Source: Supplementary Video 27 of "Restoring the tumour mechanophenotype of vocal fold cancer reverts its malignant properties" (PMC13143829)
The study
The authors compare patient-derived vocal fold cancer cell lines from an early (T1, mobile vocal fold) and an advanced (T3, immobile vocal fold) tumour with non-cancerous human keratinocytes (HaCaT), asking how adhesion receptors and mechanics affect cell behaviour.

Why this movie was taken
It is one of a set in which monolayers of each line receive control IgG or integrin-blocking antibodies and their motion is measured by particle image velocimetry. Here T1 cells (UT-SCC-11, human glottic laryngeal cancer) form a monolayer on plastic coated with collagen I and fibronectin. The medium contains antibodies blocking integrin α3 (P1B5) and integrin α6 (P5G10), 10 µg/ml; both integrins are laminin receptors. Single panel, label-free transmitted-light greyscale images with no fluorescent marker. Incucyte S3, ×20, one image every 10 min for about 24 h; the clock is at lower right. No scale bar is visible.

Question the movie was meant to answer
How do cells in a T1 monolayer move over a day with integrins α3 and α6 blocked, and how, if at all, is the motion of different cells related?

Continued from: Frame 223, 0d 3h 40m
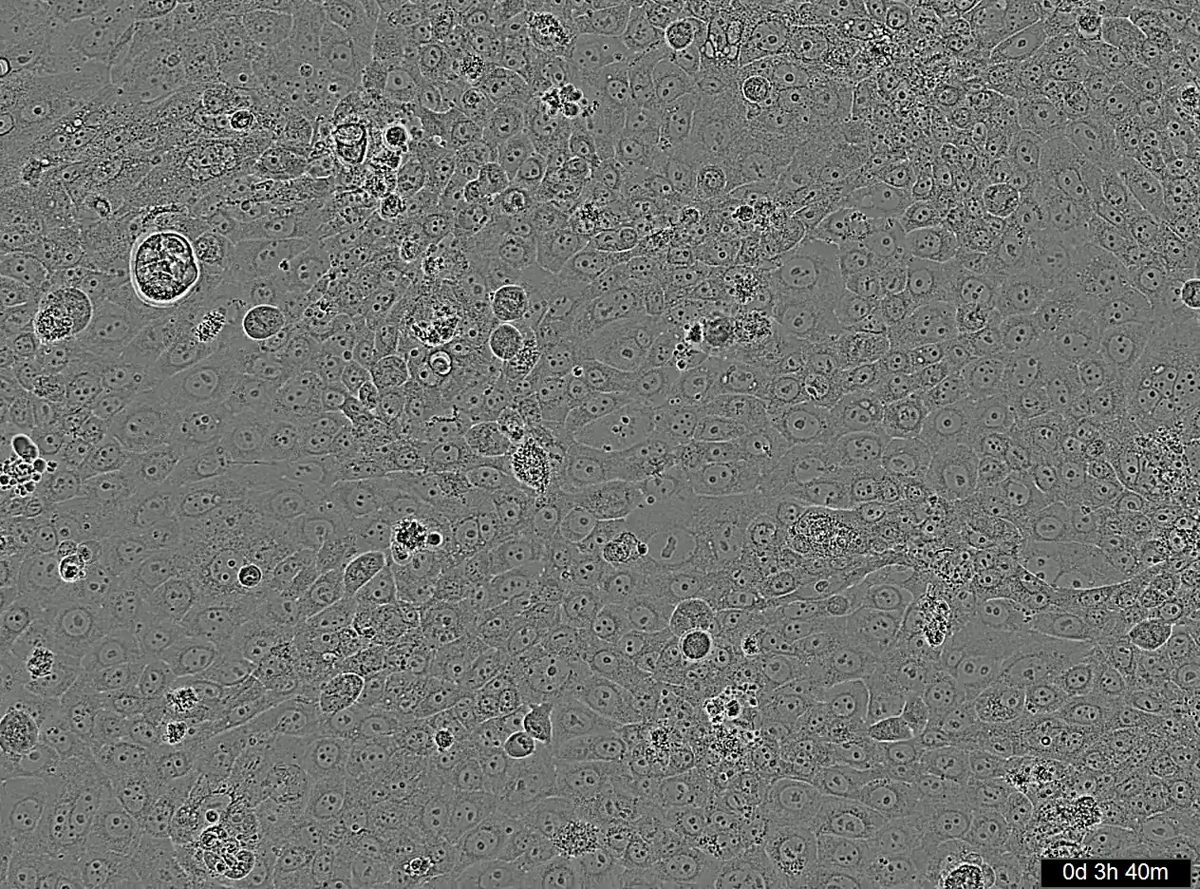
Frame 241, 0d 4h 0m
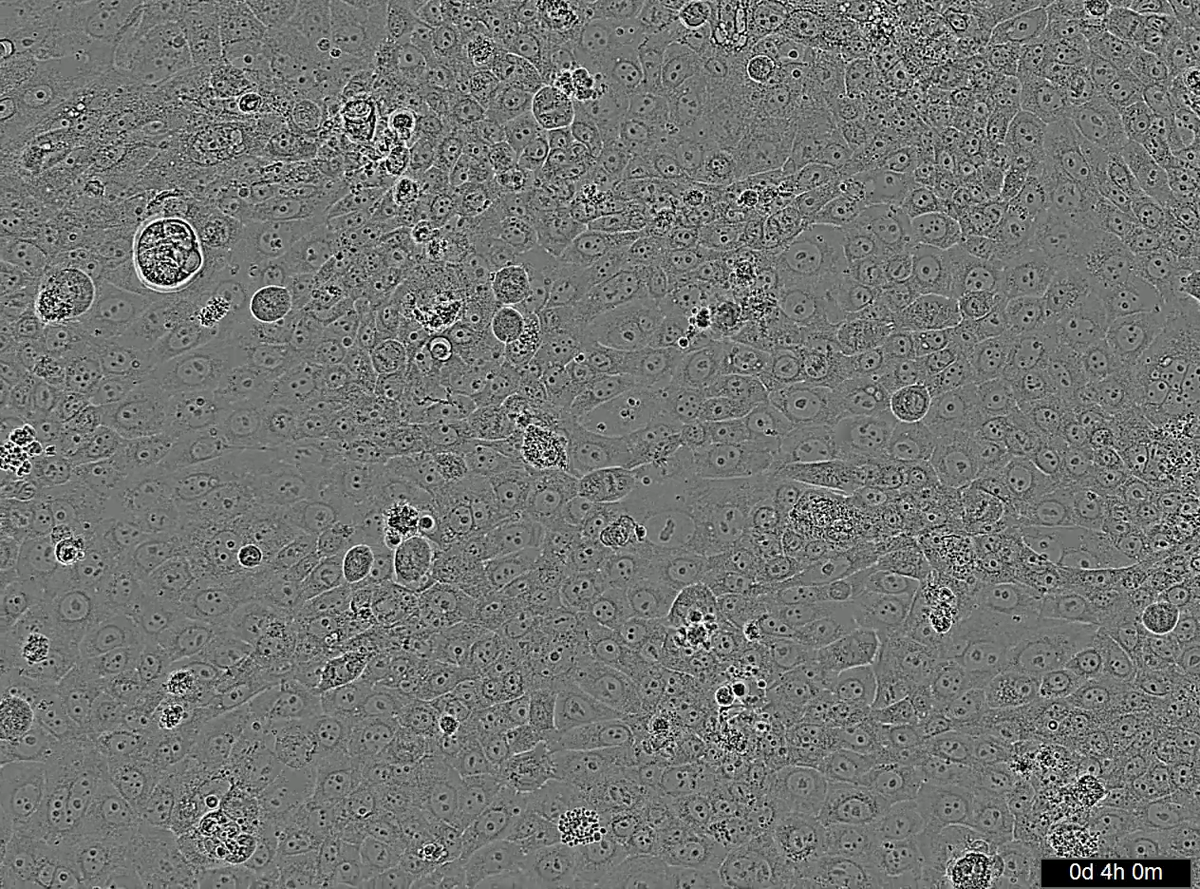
The blocked sheet keeps travelling upward as one linked layer, by about a third of a cell width in 20 minutes. Upper-middle cells now lean most strongly to the right, though they still move about twice as far up as sideways, while the left-middle and lower-left cells move up or slightly left. A few low-lying central cells advance only about three-quarters as far as the rest, yet neighbours keep their order. Junctions therefore probably share force while permitting gradual shear between regions.

Cells keep entering and leaving mitosis inside this flow. Three spread cells draw in to rounded or oval forms: one in the upper middle, one right of centre and one below the central blebbed cluster. A rounded cell at upper right turns angular by 3 h 50 min, then flattens, probably dividing. The small angular cells left of centre and the low middle pair also flatten, supporting their reading as daughters.

A smooth sphere low in the middle bursts into blebs between 3 h 50 and 4 h 0 min, probably apoptosis. The swollen left-edge blebs shrink by 3 h 50 min. Neither death leaves a visible gap.

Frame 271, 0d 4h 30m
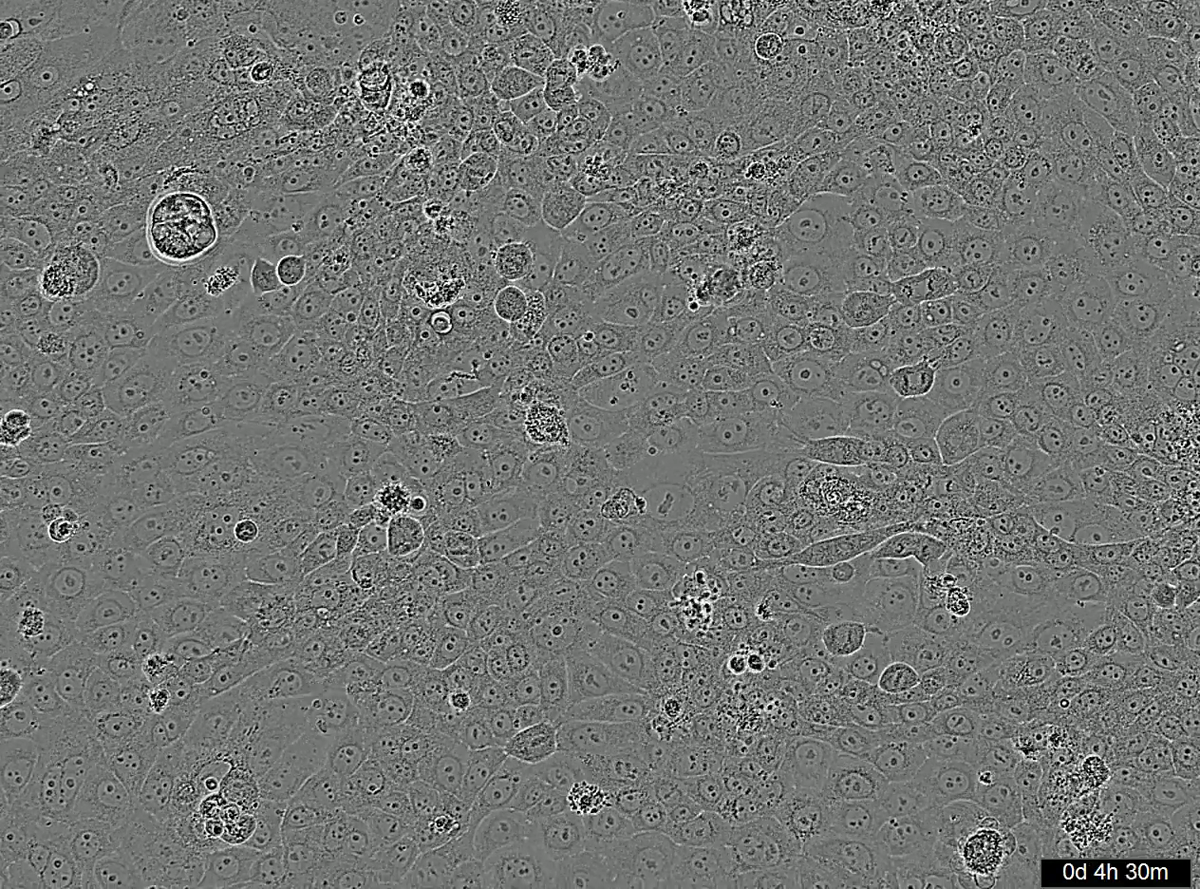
The integrin-blocked sheet keeps flowing upward as one linked layer, by about half a cell width in 30 minutes. The upper-left and left-middle cells still outpace the lower right, but heading now changes mainly across the sheet: left-edge and lower-left cells lean left, while upper-left and lower-right cells lean right. Neighbours stay together, so junctions probably still share force while local traction shifts the heading.

A burst of mitosis resolves inside the flow, supporting earlier readings of rounding. The smooth sphere near the compartmented body elongates by 4 h 20 min and becomes two daughters by 4 h 30 min. Rounded cells in the upper middle and at the right edge divide by 4 h 20 min, and the left oval below the central blebs divides by 4 h 10 min, its daughters then flattening. The sphere right of centre shows paired bands, probably anaphase, as two cells below it round up.

A blebbing cell below centre loses its outline by 4 h 10 min, probably dying, while older bleb clusters compact. No gap opens.

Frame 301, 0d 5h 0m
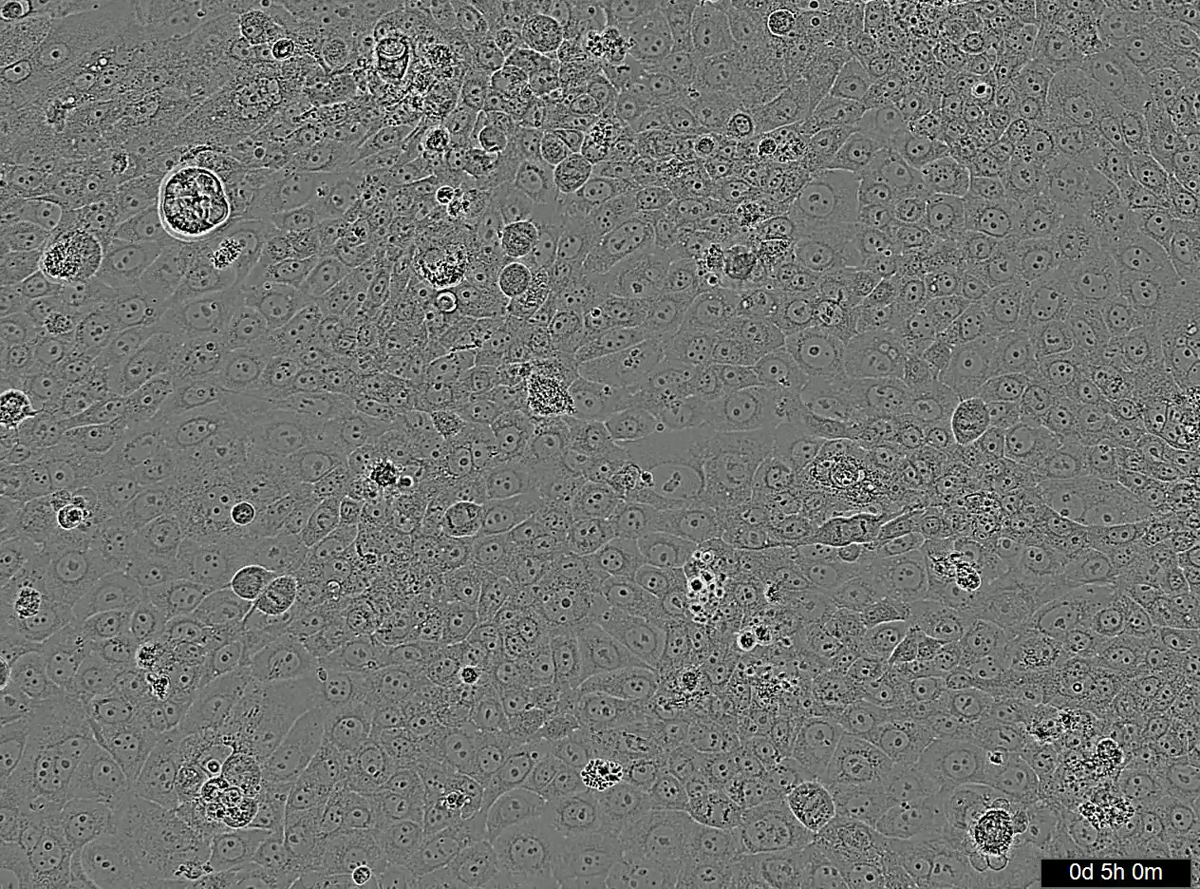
The blocked sheet still flows upward as one linked layer, by roughly half a cell width in 30 minutes, but its speed pattern has shifted. Cells along the middle and lower part of the left edge now advance only about two-thirds as far as central ones, while the upper left keeps pace, so the left side's earlier lead has ended. Upper-middle and right-hand cells lean right, while a few left of centre lean slightly left. Neighbours stay together, so junctions probably still share force while local traction changes.

The mitotic burst largely resolves. The cell with paired bands right of centre has divided by 4 h 40 min, supporting anaphase, as has an oval just above it. The two rounded cells below it and another low in the middle produce daughters by about 4 h 50 min. Most of these daughters, and the pair near the compartmented body, flatten within 10–20 minutes, suggesting that regaining matrix contact does not require the blocked integrins. Others round up, including two neighbours at lower left that keep a thin tether, and no gap opens.

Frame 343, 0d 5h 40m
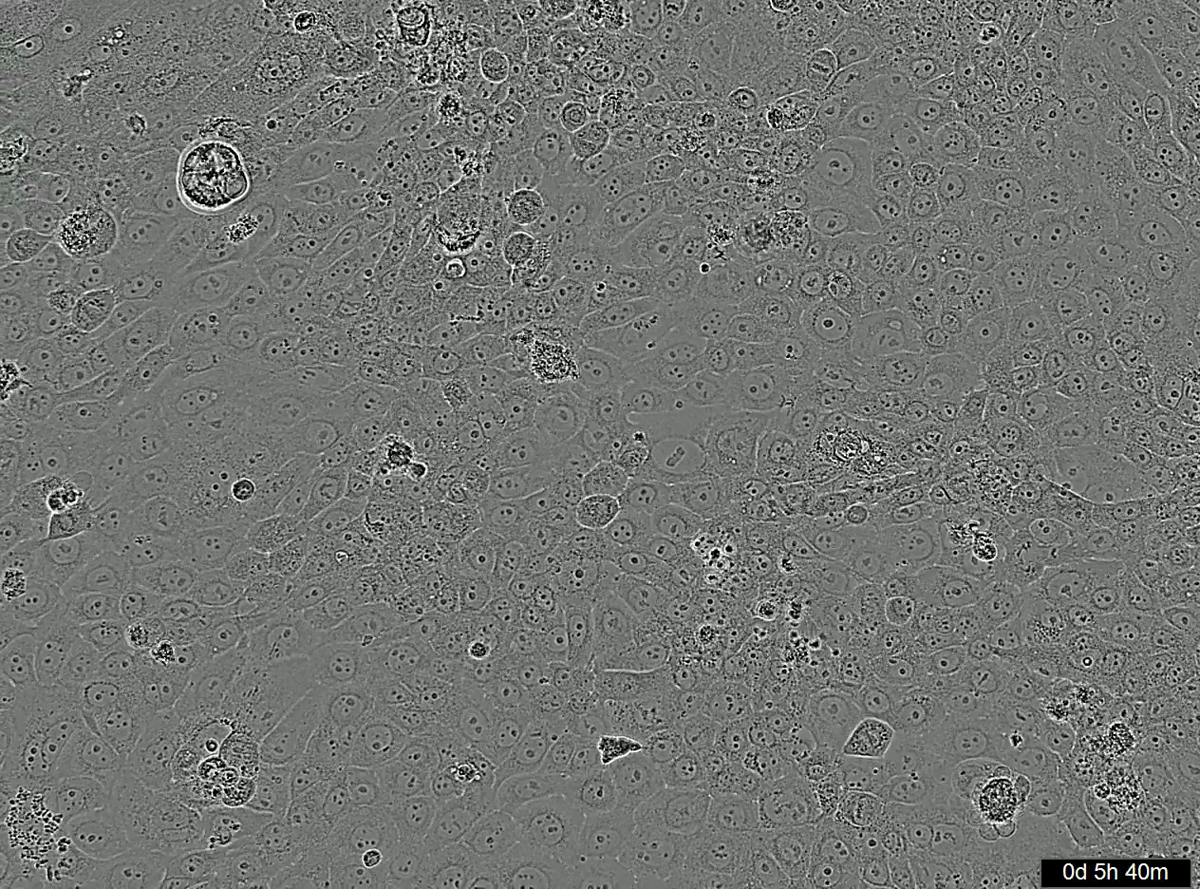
The integrin-blocked sheet still moves as one linked layer, by a little over half a cell width in 40 minutes, a pace slightly slower than before. Upper-left cells now lean strongly right, in places almost as far as up, central cells move nearer straight up, and those at lower left lean left with clearly less advance. Neighbours keep their order, so junctions probably still share force across this stretch in heading.

Mitotic cells complete division within the flow. The oval left of centre divides by 5 h 10 min and the lower one by 5 h 20 min. The right-hand oval gives angular cells by 5 h 20 min that then flatten. At least one of the tethered lower-left neighbours, banded across its middle at 5 h 0 min, appears to divide by 5 h 10 min, and the group then flattens. Others round up on the left and near the centre. A broad, spread central cell shows paired bars inside an intact, unrounded nucleus, most simply two elongated nucleoli.

A granule patch appears at the lower-left corner by 5 h 30 min, from a cell breaking up or blebbing as it contracts, and a low bleb cluster contracts into a dark, angular remnant. No clear gap opens.

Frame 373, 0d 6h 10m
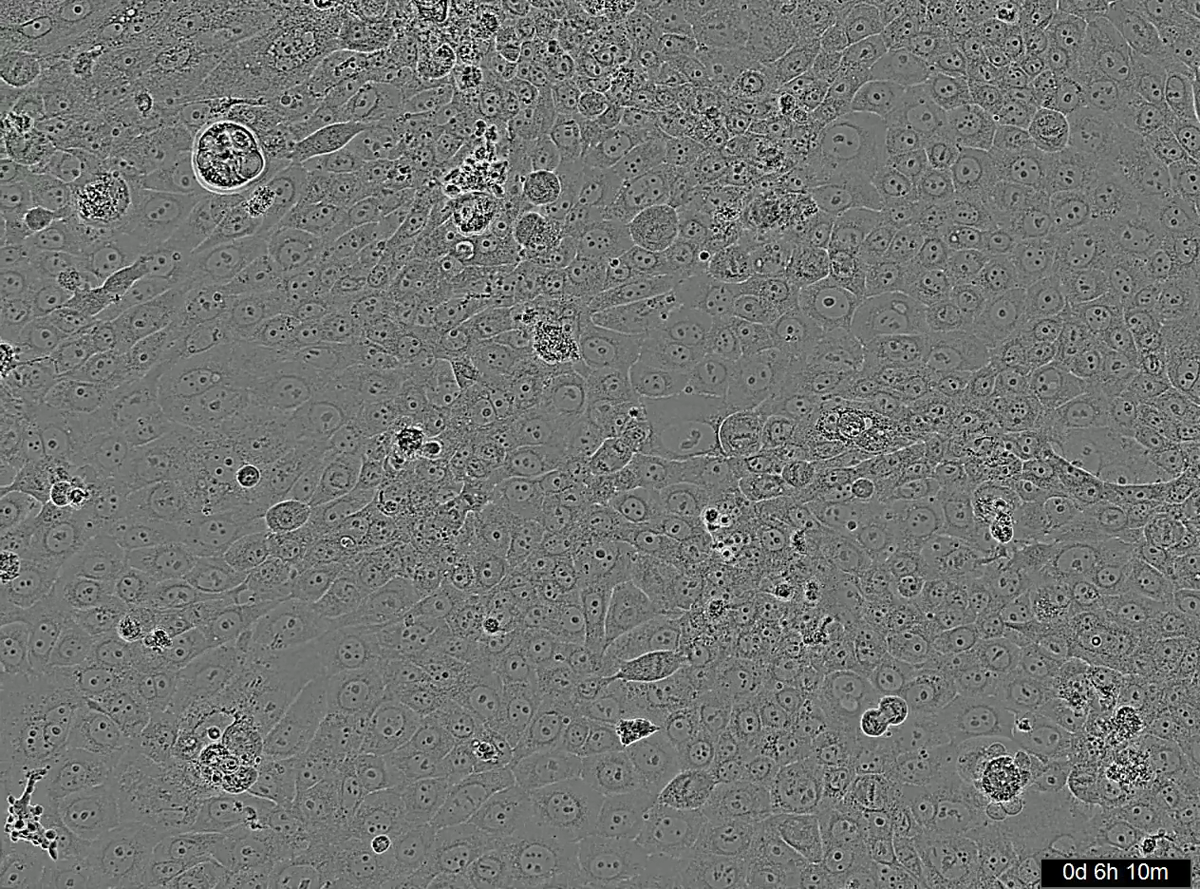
The blocked sheet still flows as one linked layer at an unchanged pace, about 0.4 of a cell width in 30 minutes. Cells around the compartmented body and low in the middle drift right about two-thirds as far as they move up, while those on the right move mostly upward and a few left-edge and lower-left cells still lean left and lag. Junctions probably keep sharing force across this slow shear.

Division continues within the flow. The oval near the centre splits by 5 h 50 min, and the left-hand oval by 6 h 0 min, its daughters stretching into slender cells. At lower right, an angular cell rounds by 5 h 50 min and becomes two round daughters by 6 h 10 min. Other cells round up or narrow, including an oval in the upper middle and a spindle beside the compartmented body.

In the upper middle, granules and blebs erupt by 5 h 50 min, probably from a dying cell. The lower-left granule patch draws in to a branched form, as a single contracting cell would, so it may not have burst. No clear gap opens.

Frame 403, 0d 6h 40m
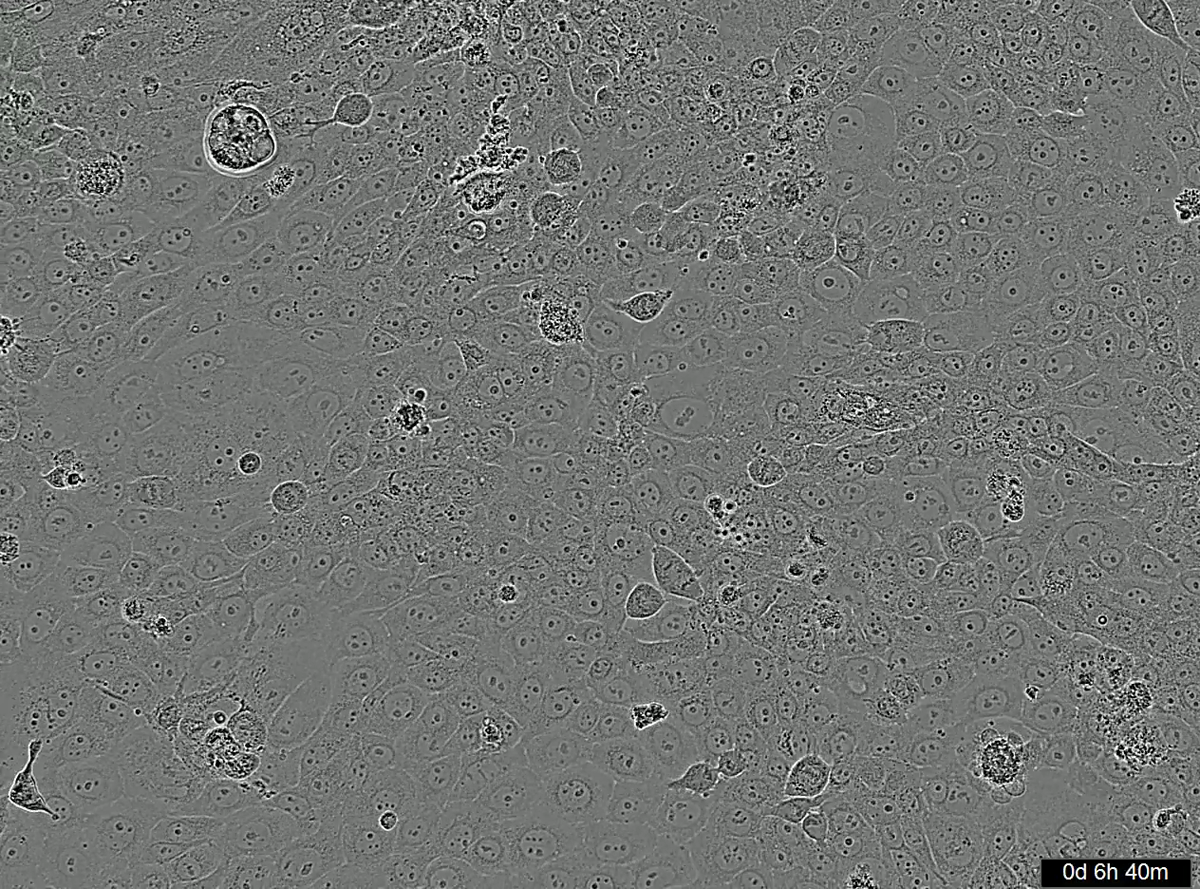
The blocked sheet keeps flowing upward as one linked layer, at about the same pace (0.4 of a cell width in 30 minutes). Cells around the compartmented body and some low in the middle still lean right, while left-edge and central cells move almost straight up, so junctions probably still share force across a gentle shear.

Cells change attachment within this flow. The spindle beside the compartmented body draws into an oval on a thin tail and outruns its neighbours, suggesting that its rear is detaching as it rounds, probably for mitosis. The lower-right daughters flatten by 6 h 30 min. The low-middle spindle becomes two-lobed by 6 h 20 min and then flattens, probably dividing, while the oval below it gives way to small angular cells.

The branched lower-left body draws into a smooth, angular form with thin processes by 6 h 20 min, which fits one contracted cell better than loose debris. Blebs appear at the right edge, probably from a dying cell, without a clear gap.

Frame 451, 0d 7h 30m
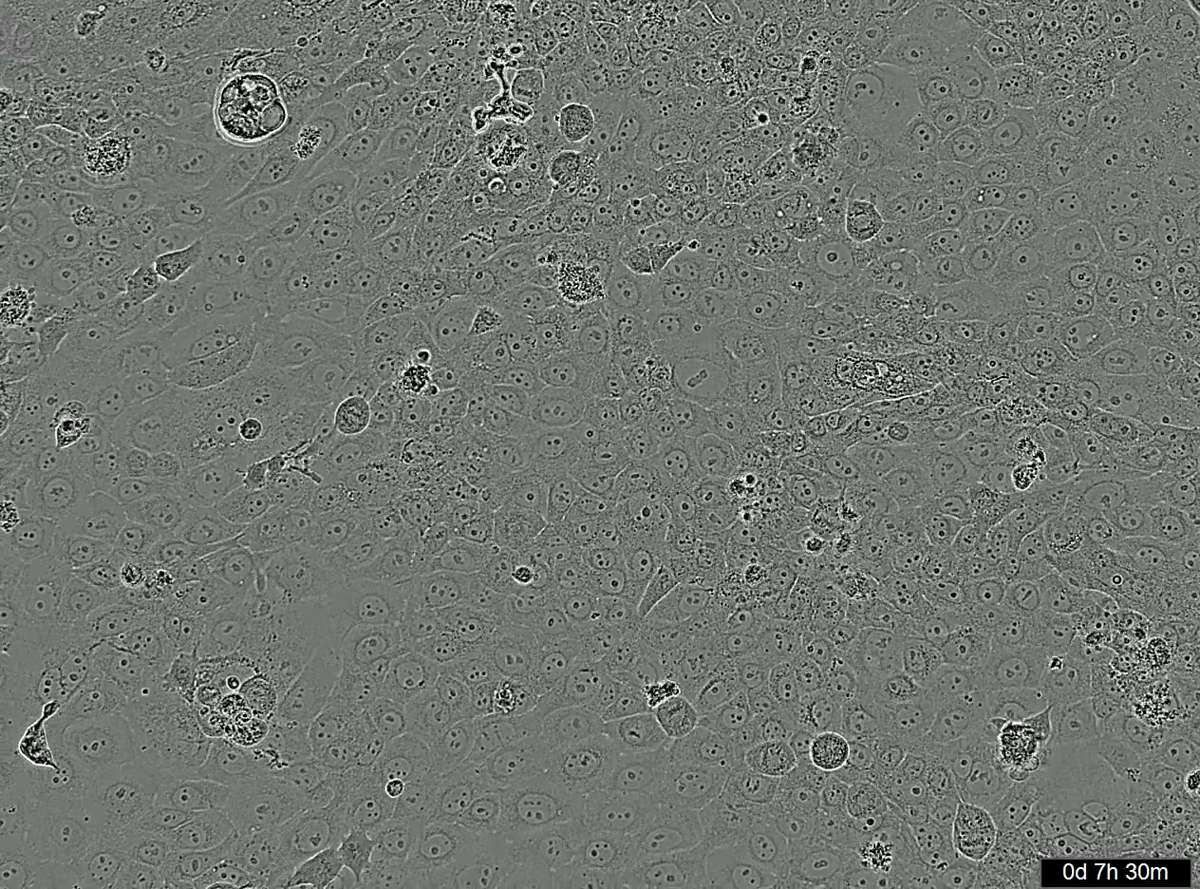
The blocked sheet still moves upward as one linked layer at a similar pace, by roughly two-thirds of a cell width in 50 minutes. Left-edge cells no longer lean left; most cells now head up with a small rightward lean, strongest on the right and low in the right centre. Headings are therefore somewhat more alike than before, perhaps because cells have equalised their pulls through shared junctions.

The tailed oval beside the compartmented body becomes two small cells by 7 h 10 min and then flattens, supporting mitotic rounding. A tailed upper-middle cell follows the same course: round at 7 h 0 min, elongated at 7 h 10 min, two daughters at 7 h 20 min. Ovals below and right of centre also divide by 7 h 0 min. At lower right, another rounds with a dark bar, probably a metaphase plate.

The upper-middle blebs and granules condense into a smooth, branched strand, and the lower-right granular body contracts to an angular form. Probably dying material stays attached and is carried along, with no clear gap.

